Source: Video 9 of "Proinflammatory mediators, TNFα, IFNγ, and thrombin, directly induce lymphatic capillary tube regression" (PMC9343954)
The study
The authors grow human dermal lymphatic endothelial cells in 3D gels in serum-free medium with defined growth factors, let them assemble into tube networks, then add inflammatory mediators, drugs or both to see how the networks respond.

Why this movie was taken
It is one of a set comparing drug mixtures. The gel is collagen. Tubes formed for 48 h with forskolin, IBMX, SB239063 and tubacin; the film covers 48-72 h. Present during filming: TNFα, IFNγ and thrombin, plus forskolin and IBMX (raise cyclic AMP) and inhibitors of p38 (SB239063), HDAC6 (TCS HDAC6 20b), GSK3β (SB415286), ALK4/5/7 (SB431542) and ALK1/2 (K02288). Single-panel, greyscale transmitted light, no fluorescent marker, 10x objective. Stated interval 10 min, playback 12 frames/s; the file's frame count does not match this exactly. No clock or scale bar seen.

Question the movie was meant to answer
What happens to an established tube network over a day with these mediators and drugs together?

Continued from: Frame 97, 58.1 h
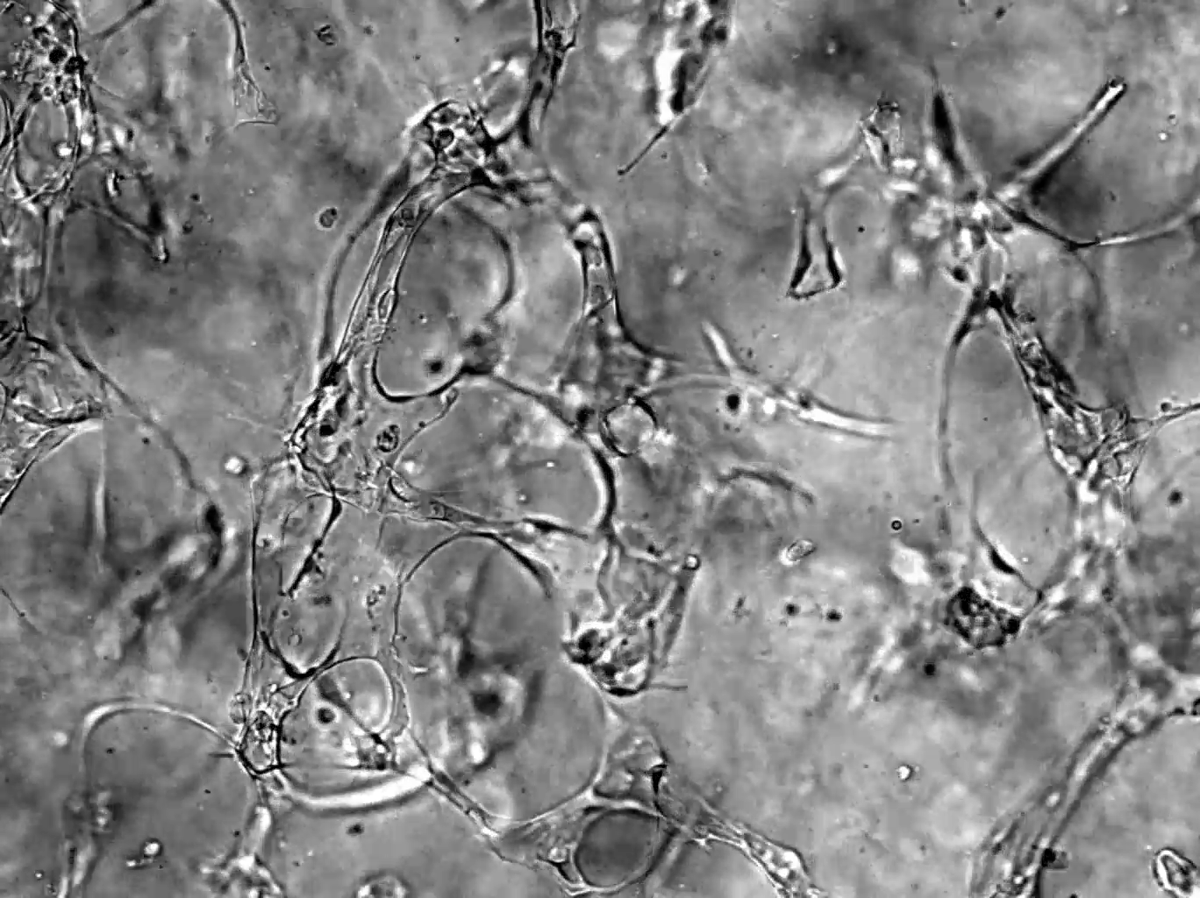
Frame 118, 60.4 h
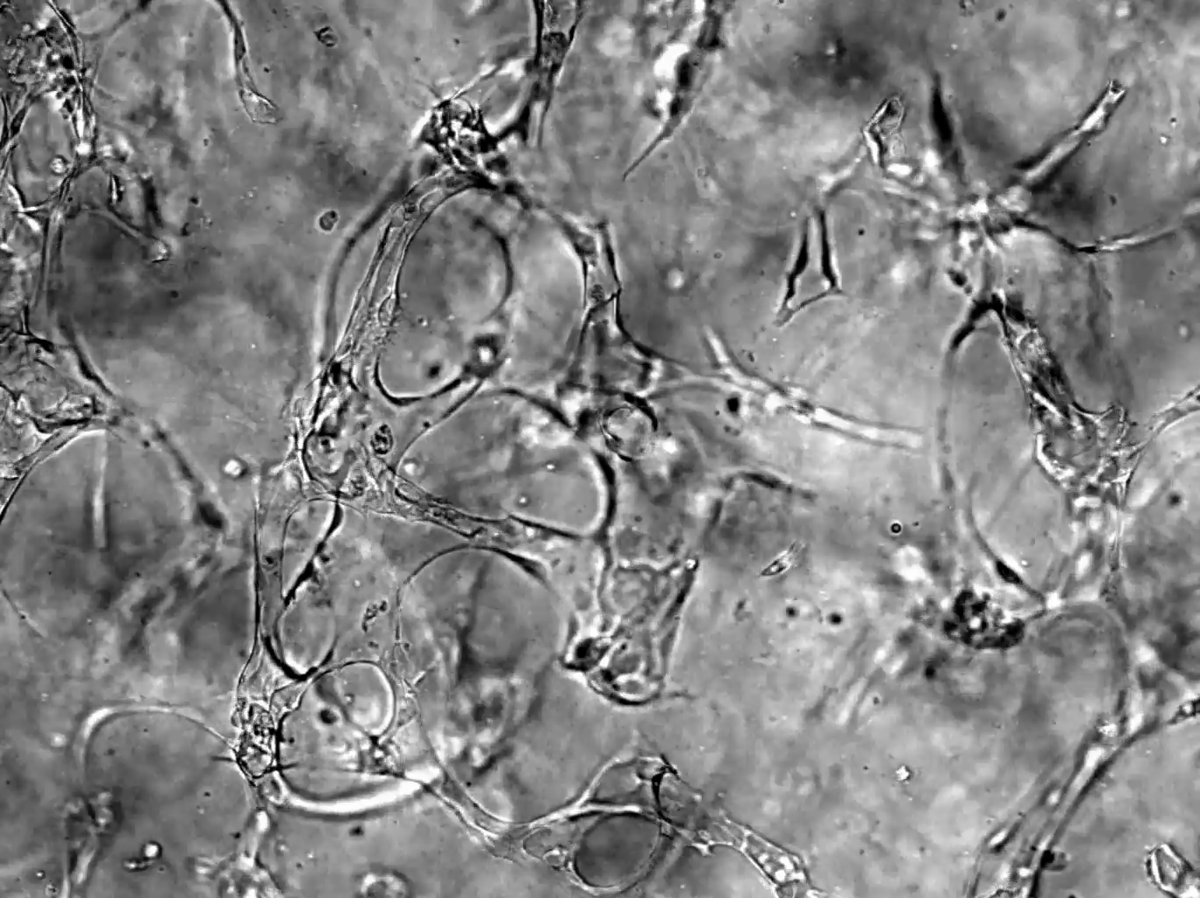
Some endothelial cells are now extending processes into the collagen while others still contract, so the network is no longer only retreating. The left foot of the two-legged cell draws out steadily into a pointed tip from about 59.2 h, and the pale cord beside the arch's right limb lengthens slightly at its free end. Because both changes build over several frames, they look more like actin-driven protrusion with new adhesion than focus drift, although collagen relaxing or the cord tilting into the plane could also contribute.

The arch's right limb does the opposite. Its rounded inclusions become smaller or less distinct, and its upper wall narrows to an angular outline, as if vacuoles or lumen remnants were being squeezed or emptied, but the limb stays attached.

The body at the arch's inner junction turns round again near 60.1 h, which remains focus-sensitive. The lower ring and right-hand knot persist. Protrusion suggests that these particular cells are alive; it does not show that the drugs are rescuing tubes.

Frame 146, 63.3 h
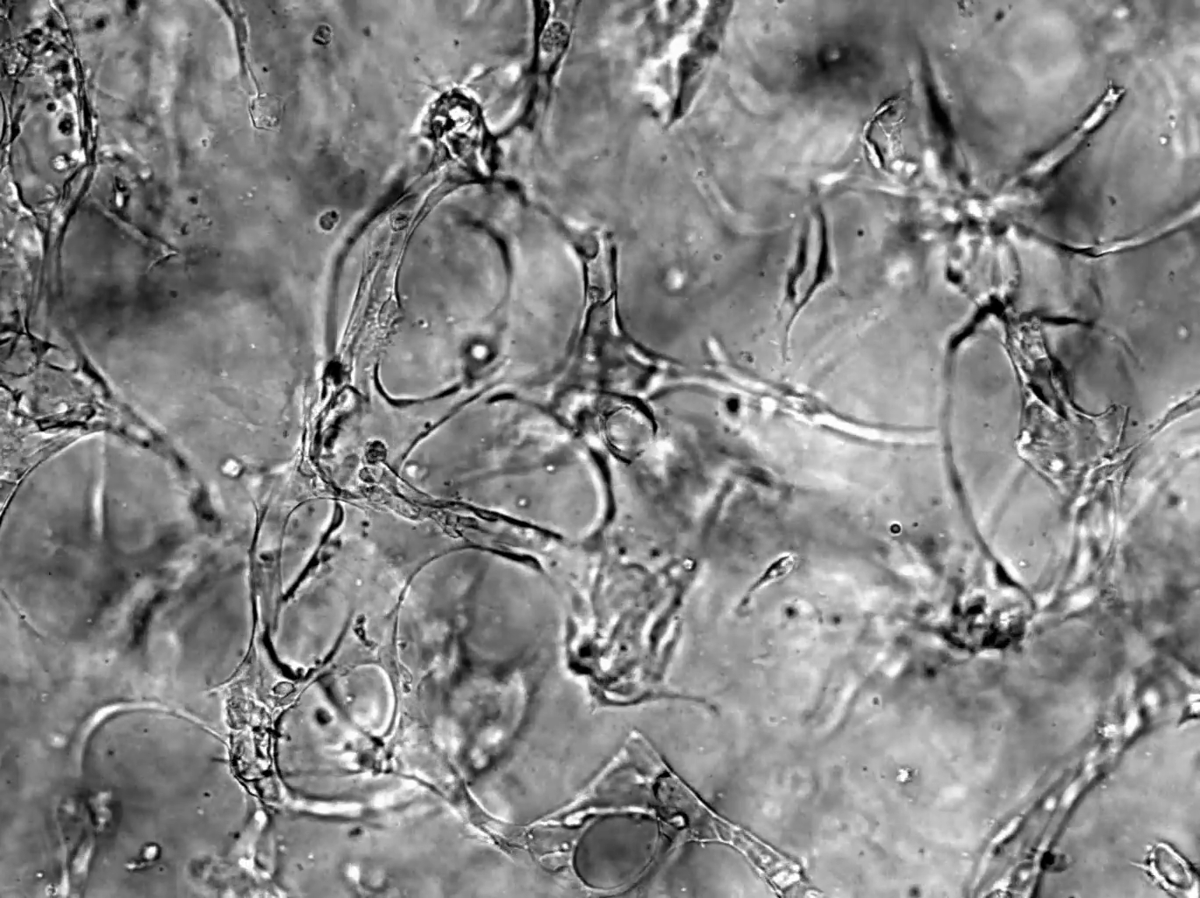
Endothelial protrusion has become the more widespread activity, with cells at several separate sites reaching into collagen while retraction continues elsewhere. The two-legged cell draws its feet together into a spindle with a lengthening tail, and the central sheet extends a thin process from its lower edge. The cell beside the lower ring sharpens into a pointed apex by about 61.9 h. The foot that the isolated arc lost also elongates and grows a tail, so it is probably a living cell, not the dying fragment I had suspected.

The pale cord advances until its tip overlaps the long left strand, though one plane cannot show that they join. From 62.8 h a dark curved process reaches outward above the right-hand knot. Actin-driven extension with new integrin adhesion fits these gradual changes. Thrombin's waning may have allowed it, but in endothelial monolayers that effect fades within about an hour (PMC4254100), so a slower change in the cells or drugs is probably also involved.

Against this, the upper-right cord loses its pointed tip and the upper junction rounds up. The main arch and lower ring persist, but no rebuilt tube is evident.

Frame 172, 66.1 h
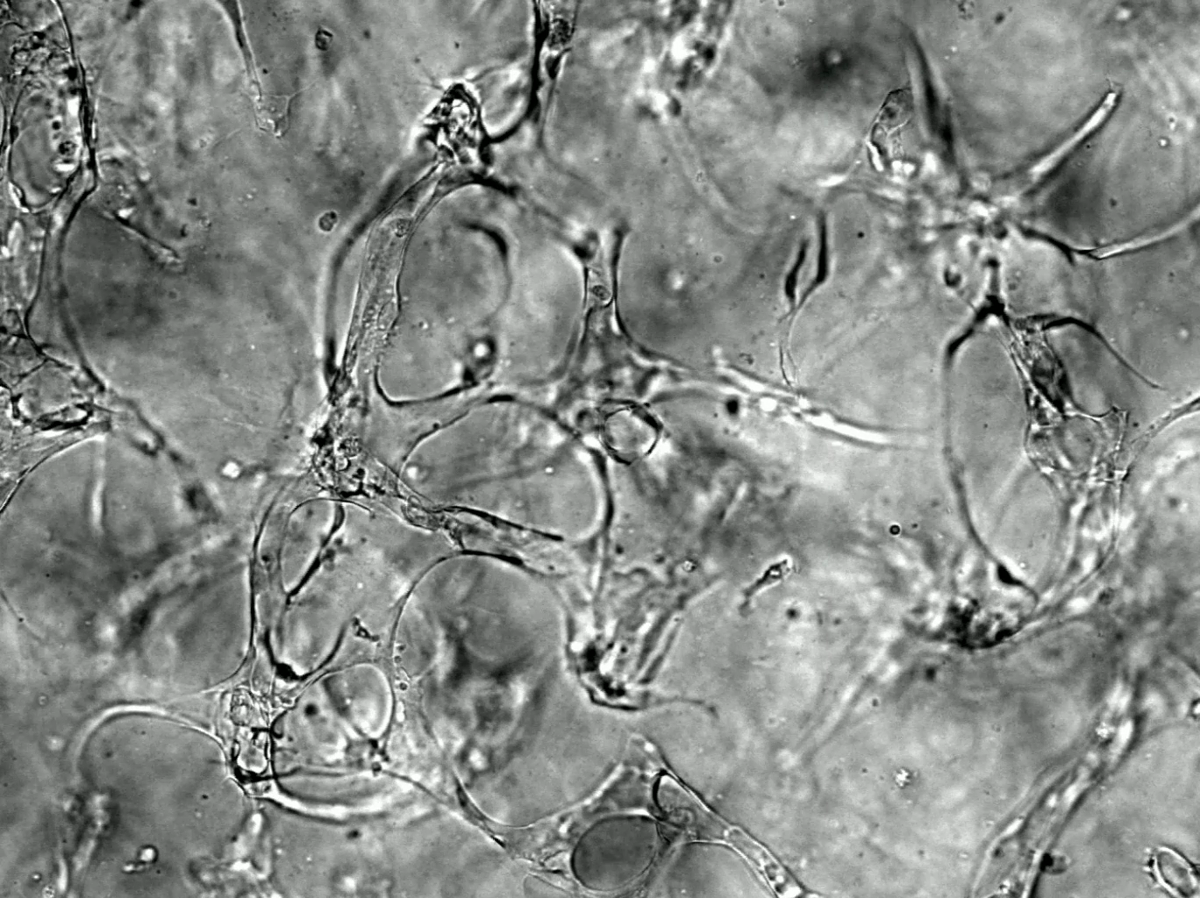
Protrusion and contraction continue side by side, but one protruding endothelial cell now seems to have found a target. The two-legged cell's tail lengthens steadily until it meets the pale cord around 64.3 h, then keeps that contact as a thin, slightly forked process. Lasting overlap suggests adhesion, perhaps an early junction, though they could still lie at different depths. The pale cord's own tip fades back from the long left strand, so its earlier overlap did not become a lasting link. The dark curved process above the right-hand knot gains a longer, sharper tip.

Beside the arch's right limb, the small ring seen since about 53 h becomes a complete, dark-edged circle by 66.1 h. It could be a tube cut across, with its wall closing or thickening, or one large vacuole; focus may sharpen it.

Cells at the arch's lower-left corner gradually bunch into a coarse granular cluster, and the central sheet narrows while keeping its lower process. The upper-right cord loses its outline, suggesting regression or drift out of focus. The upper junction flattens again, so its earlier rounding was reversible.

Actomyosin contraction and actin-driven exploration probably differ cell by cell. The main arch and lower ring persist.

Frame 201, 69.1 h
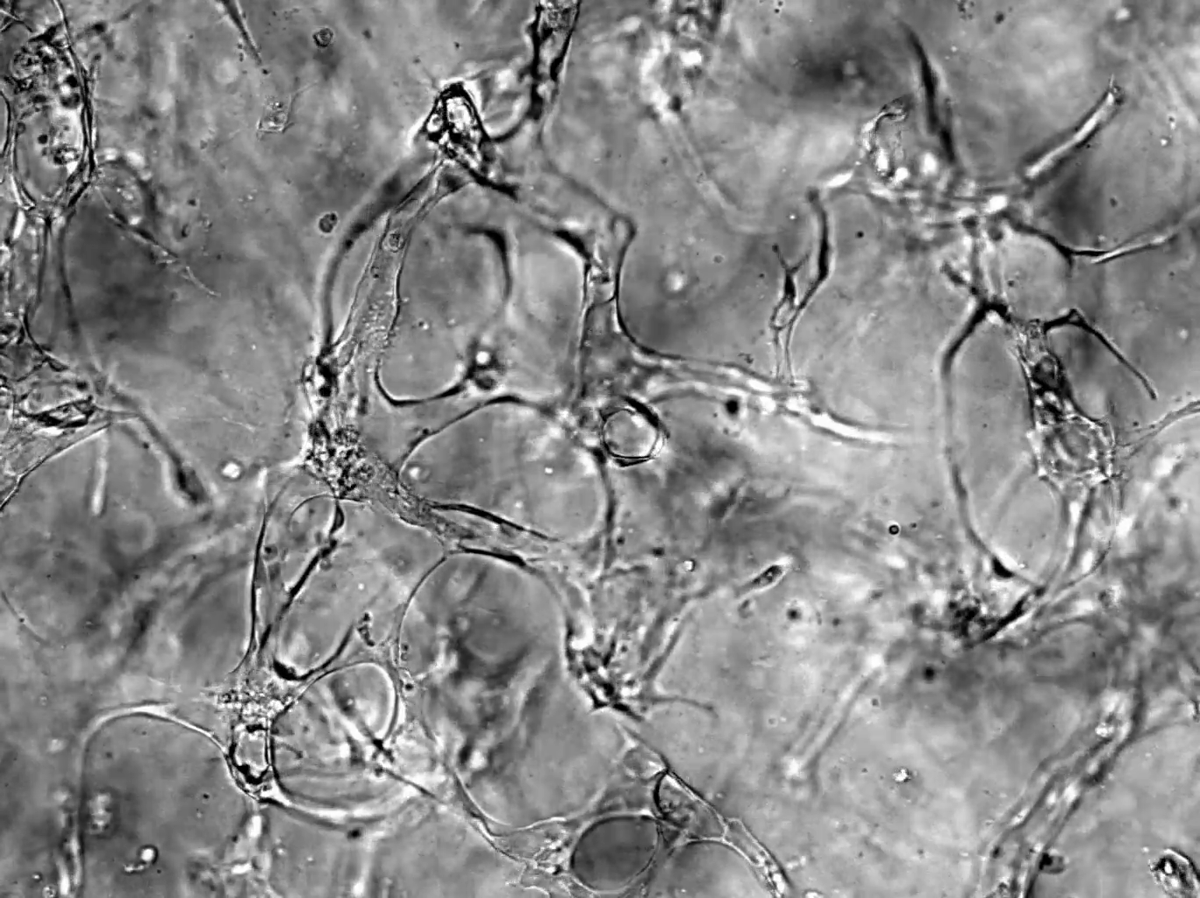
One endothelial cell is now bridging a gap, so some of the earlier probing is turning into reconnection. The two-legged cell keeps its lower contact with the pale cord and stretches upward until, by about 68.1 h, its other end meets the right-hand junction. It then broadens its lower contact and puts out short spikes. Such lasting contacts fit actin-driven protrusion followed by adhesion and perhaps VE-cadherin junctions, although overlap at different depths is possible and no lumen is seen. The cell beside the lower ring sends a thin spike from its apex toward the central sheet's lower tip and holds it there from about 67.1 h, but a narrow gap remains, so this is an approach and not a proven link.

Along the arch's top, an outer wall gradually becomes continuous from the right limb toward the upper junction, suggesting cell spreading or tube widening; focus may contribute. Its lower-left cells still bunch, with a dark body becoming a small ring-like compartment. The closed ring by the right limb persists.

At lower right, an isolated oval cell condenses into a dark granular body, possibly dying. Reconnection and local contraction therefore coexist, while the arch and lower ring persist.

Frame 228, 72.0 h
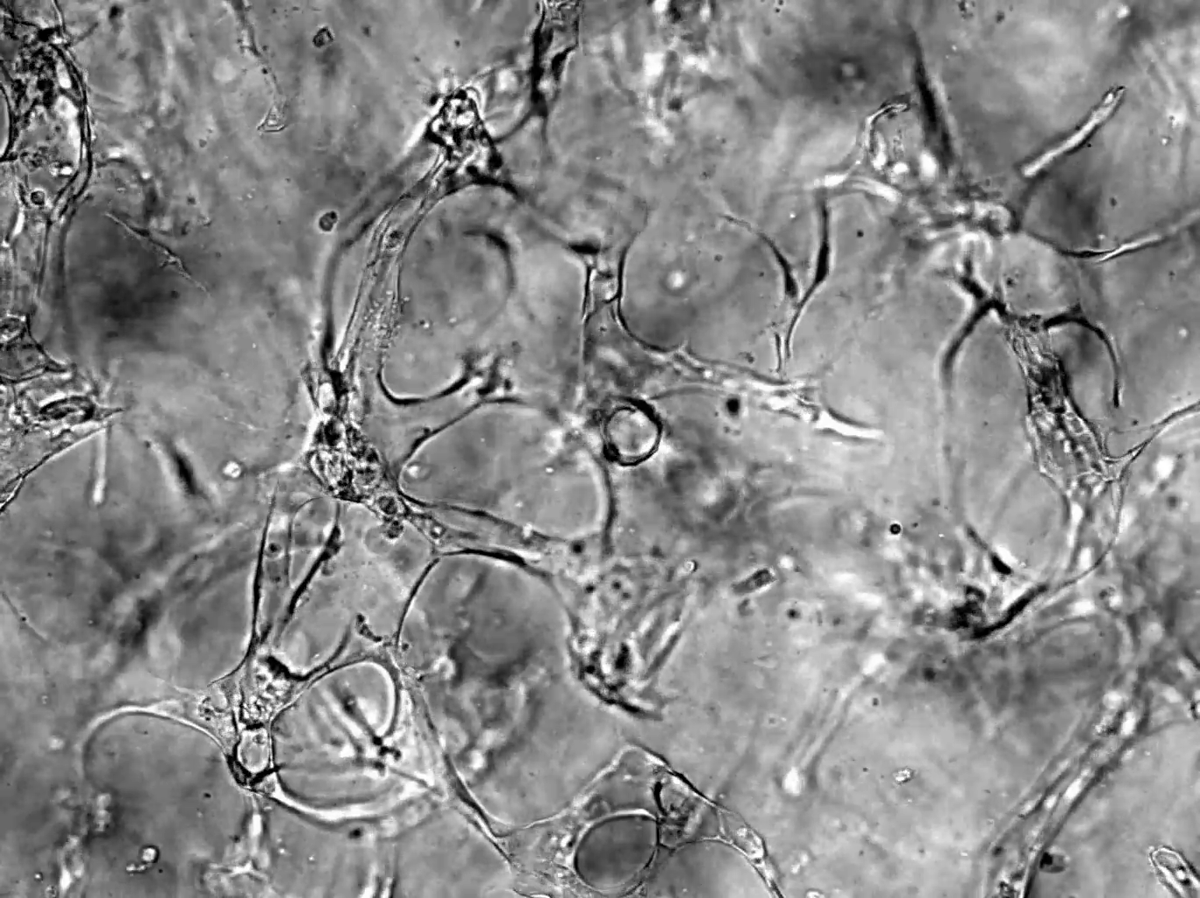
Some endothelial cells keep probing the collagen while another link in the network fails. The cord from the arch's right side down to the central sheet becomes beaded and thin from about 69.7-70.7 h and then shortens away from the sheet, whose upper part breaks into faint threads and dark specks. Bead-like varicosities fit a cell process losing membrane tension or cytoskeletal support as it retracts. Near 70.1 h the round body at the arch's inner junction abruptly becomes small and irregular, as if it burst or contracted; no refocus accompanies this.

The spike from the cell beside the lower ring shortens from about 70.7 h and is almost gone by 72.0 h, so that approach failed. At far left, the cord from the junction separates to leave an isolated spindle. The two-legged cell reaches close to the pale cord and grows one spike into a long process, consistent with actin-driven protrusion.

The upper junction and the arch's lower-left corner put out small rounded bodies; blebbing from contraction or injury would fit. The isolated lower-right cell elongates again, so my suggestion that it was dying looks unlikely.

The main arch, lower ring and closed ring survive in a thinned network. A companion film with the same mediators but only the original four drugs ends largely as granular debris, so the added or exchanged inhibitors probably help.

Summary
Lymphatic endothelial tubes persist when cell junctions and adhesion to collagen withstand actomyosin tension. Thrombin usually raises that tension through RhoA, TNFα and IFNγ can weaken junctions and kill cells, and cyclic AMP usually opposes both tension and leak.

At 48.0 h the cells formed an extensive, connected network. Between 48.3 and 49.4 h they bunched together, thin links failed and the central junction let go of its cords, although focus shifts exaggerated some of this. From 49.4 to about 58 h the loss was slower and local, with anchors released one at a time while the large arch and lower ring held. From about 58-59 h some cells extended processes into the collagen. The two-legged cell met the pale cord near 64.3 h and stayed at or close to it, whereas a spike from the cell beside the lower ring came near the central sheet at 67.1 h and withdrew. A small ring beside the arch closed into a complete circle by 66 h. Near 70 h the cord from the arch to the central sheet beaded and parted. By 72.0 h a thinned network remained, with living, reshaping cells but no clearly rebuilt tube.

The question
With these mediators and drugs together, the established network regresses substantially but does not disappear. Comparing 48.0 with 51.0 h shows most of the loss: the broad lower connection and many walls are gone, and cells have gathered into clusters. Comparing 51.0, 58.1 and 72.0 h shows much slower change. The correlation of fine structure between images about 1.4 h apart rises from 0.15 at the start to 0.45 by 50.9 h and about 0.7 from 56 h.

Companion films help with the cause. With the original four drugs and no mediators, the network keeps its layout over the first hours and remains at 72 h, so the mediators are the likely trigger of early failure. With those drugs plus mediators, loss continues all day and ends largely as granular debris. Films with GSK3β inhibition added, then the HDAC6 inhibitor exchanged, then ALK4/5/7 blocked, all still contain tubes at 72 h. The movie therefore supports partial protection by the larger mixtures, not full protection or recovery. It does not show what K02288 adds, and each condition is one field. There is no film of mediators without any drugs, and one unlabelled, drifting plane leaves open lumens, permeability and death unmeasured.

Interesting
First, contraction came early and widespread protrusion late (48.3-49.4 versus 59-69 h). In endothelial monolayers thrombin's leak peaks within 10 min and fades in about an hour, with recovery needing cyclic AMP and Rac1 (PMC4254100). That could fit the early burst, but the later protrusion needs a slower cause, perhaps protease loss or adaptation to the drugs. I am fairly sure of the order, but unsure of the cause. Omit thrombin or re-add it at 60 h, with RhoA and Rac1 biosensors.

Second, broad tubes and closed loops outlasted many thin links, and even at 70 h it was a thin cord that failed. Wider walls may share load across more junctions and adhesions, or retain more basement membrane. Survival is clear for the arch and lower ring; a general rule is only a guess. Measure tube calibre before treatment against survival, stain for VE-cadherin and collagen IV, and cut strands by laser to estimate tension.

Third, rounded or condensed cells were not always dying. The arc's detached foot became compact and granular, then elongated with a tail, and an isolated cell that condensed later elongated. Elsewhere a dark body was shed at the arch's inner junction and the round body there became irregular near 70.1 h, which may be injury. My confidence is low because focus altered several outlines. Confocal imaging of membrane-labelled cells with a caspase reporter and a death dye would test it.

